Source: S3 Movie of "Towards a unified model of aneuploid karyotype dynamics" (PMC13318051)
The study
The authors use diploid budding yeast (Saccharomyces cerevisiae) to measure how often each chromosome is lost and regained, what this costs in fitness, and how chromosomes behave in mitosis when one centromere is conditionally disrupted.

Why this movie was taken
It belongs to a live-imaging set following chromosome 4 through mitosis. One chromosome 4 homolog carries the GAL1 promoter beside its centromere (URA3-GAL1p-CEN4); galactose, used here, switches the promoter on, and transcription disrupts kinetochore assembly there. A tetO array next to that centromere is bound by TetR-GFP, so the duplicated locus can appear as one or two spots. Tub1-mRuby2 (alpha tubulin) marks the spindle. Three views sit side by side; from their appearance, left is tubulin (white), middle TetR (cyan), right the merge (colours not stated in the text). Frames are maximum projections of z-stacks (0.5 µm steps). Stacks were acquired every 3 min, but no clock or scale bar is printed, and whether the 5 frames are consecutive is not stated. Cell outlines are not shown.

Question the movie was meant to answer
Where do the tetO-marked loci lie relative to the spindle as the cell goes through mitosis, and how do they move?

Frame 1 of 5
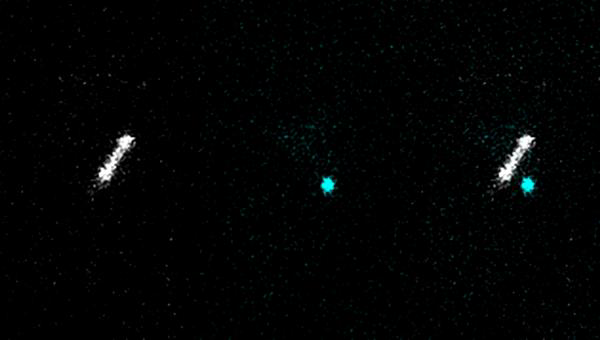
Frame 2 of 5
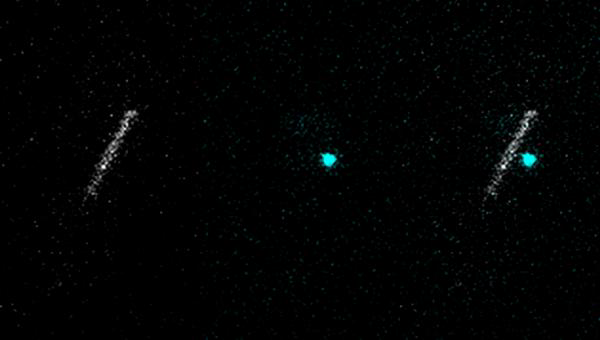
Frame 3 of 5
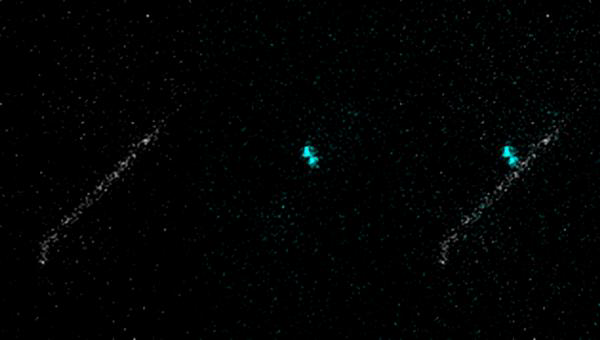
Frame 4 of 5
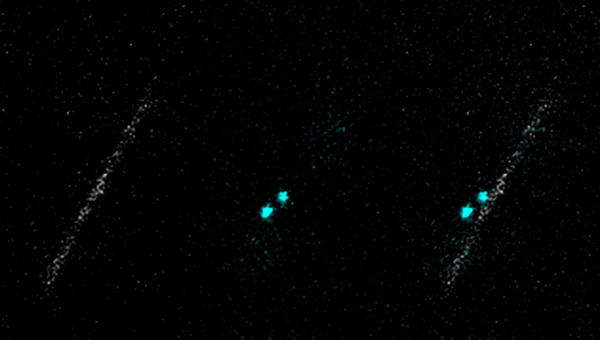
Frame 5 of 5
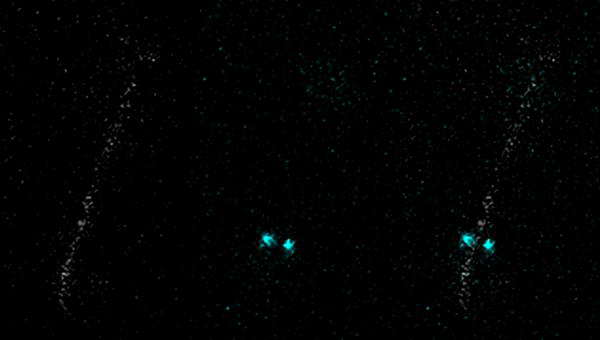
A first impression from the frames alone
Both sisters may be heading into the bud, not staying in the mother. Frames: the poles move unequally. Between frames 2 and 3 the pole that later receives the foci moves roughly twice as far as the other. A new patch of faint TetR-GFP haze appears in frame 3 on that side, where frames 1-2 showed none, while the other lobe stays nearer the original nucleus. The foci go from about two-thirds of the spindle length from this far-moving pole (frame 3), to about 0.3-0.45 (frame 4), to about a quarter (frame 5). Established: before anaphase the nucleus lies in the mother near the neck, and in anaphase the bud-directed pole travels farther. Inference: the far-moving pole is probably in the bud, so both sisters passed from the mother-side half to the bud-side half during late anaphase. The notes left mother and bud unassigned and cite related GAL-CEN3 work in which unsegregated foci mostly stay in the mother. If confirmed, this cell is an exception, and the daughter could receive the extra copy.

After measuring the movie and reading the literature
Both chromosome copies pass into the bud
In this one yeast cell, both copies of a chromosome whose centromere was switched off cross from the mother into the bud late in division, which is what the source paper says this movie shows.

What could not be tested comes first: no brightfield or neck marker is published for this cell, so the neck position is the authors' line, and nothing here tests the force that moves the chromosomes.

The first reader proposed that both sister copies of chromosome 4 enter the bud in this one cell, although mother and bud are unmarked in the movie. That is correct, and it is what the authors show the movie for.

In the pixels the observation holds. Between frames 2 and 3 the lower pole moves about 69-76 px and the upper about 30. This imbalance is confined to that interval; in frames 1-2 and 4-5 the upper pole moved more. Faint TetR haze peaks appear on the lower side in frames 3 to 5 and not before, but the mean haze there is too weak to separate frame 2 from frame 3. The foci go from 0.68 of spindle length from the lower pole in frame 3 to about 0.4 in frame 4 and 0.25 in frame 5.

The reader inferred the bud from the far-moving pole. Fig 7C settles it as far as the published data can: it is the same cell turned by 180 degrees, with 7 of 7 focus positions matching to a mean of 1.4 px, and it labels bud, mother and neck. Mapped back, the neck moves by no more than about 5 px, which excludes drift. The foci are 1.6 µm on the mother side in frame 3, 0.4 and 1.2 µm on the bud side in frame 4, and 2.2 µm inside the bud in frame 5. The far-moving-pole rule also held in the one other cell where it could be measured, S2.

None of the other five movies shows both foci entering the bud, as their labels predict. The paper counts 4 of 60 galactose cells as this type. PMC4851351 had already seen two foci only in the daughter bud in 6% of GAL-CEN3 anaphases. Nothing is left as new.

The linkage explanation remains an inference for this cell: the bridge examples in Fig 8B and C and the Nuf2 example in S9 (legend only) are of Type 2. Late attachment or passive carriage is not excluded. I withdraw an earlier remark that the crossing precedes maximum spindle length: on re-measurement, frame 4 (9.8-10.0 µm) and frame 5 (9.8-11.5 µm) cannot be separated.

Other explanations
1. Far-moving pole is in the mother, foci retained as usual. Against: Fig 7C labels and neck line. About 1%.
2. Unequal pole movement is drift or re-cropping. Against: mapped neck static to about 5 px. About 1%.
3. Foci remain at the neck (Type 2). Against: both about 2.2 µm inside the bud in frame 5. About 1%.
These are rivals for destination. For mechanism, none was tested in this cell: linkage to attached chromosomes (paper's view, perhaps 50%), late attachment by residual kinetochore function (perhaps 25%), passive carriage with the elongating nucleus (perhaps 25%). These are judgements, not measurements.

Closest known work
PMC13318051 (source, opened): same cell, same conclusion; nothing is left as new.
PMC4851351 (opened at passages), nearest other paper: haploid GAL-CEN3 yeast; anaphase foci only in the daughter bud were rare, 7% as one focus and 6% as two; pedigrees were mother-only in 67.6% (71/105). Same: inactivated centromere, occasional transfer of both sisters to the bud. Differs: chromosome 3, haploid, LacO, cohesin-based interpretation. Other hits were seen only as search openings.

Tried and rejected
Withdrawn: crossing before maximum spindle length. Re-measured length is 241-246 px (9.8-10.0 µm) in frame 4 and 242-283 px (9.8-11.5 µm) in frame 5, against the 9.0 and 11.4 µm used; the ranges touch, so the movie does not contradict the paper's timing. Largest-blob pole fitting failed in frame 5. Mean bud haze did not separate frames 2 and 3. Pole tests in S1 and S4 were not usable. S9 Fig could not be opened.

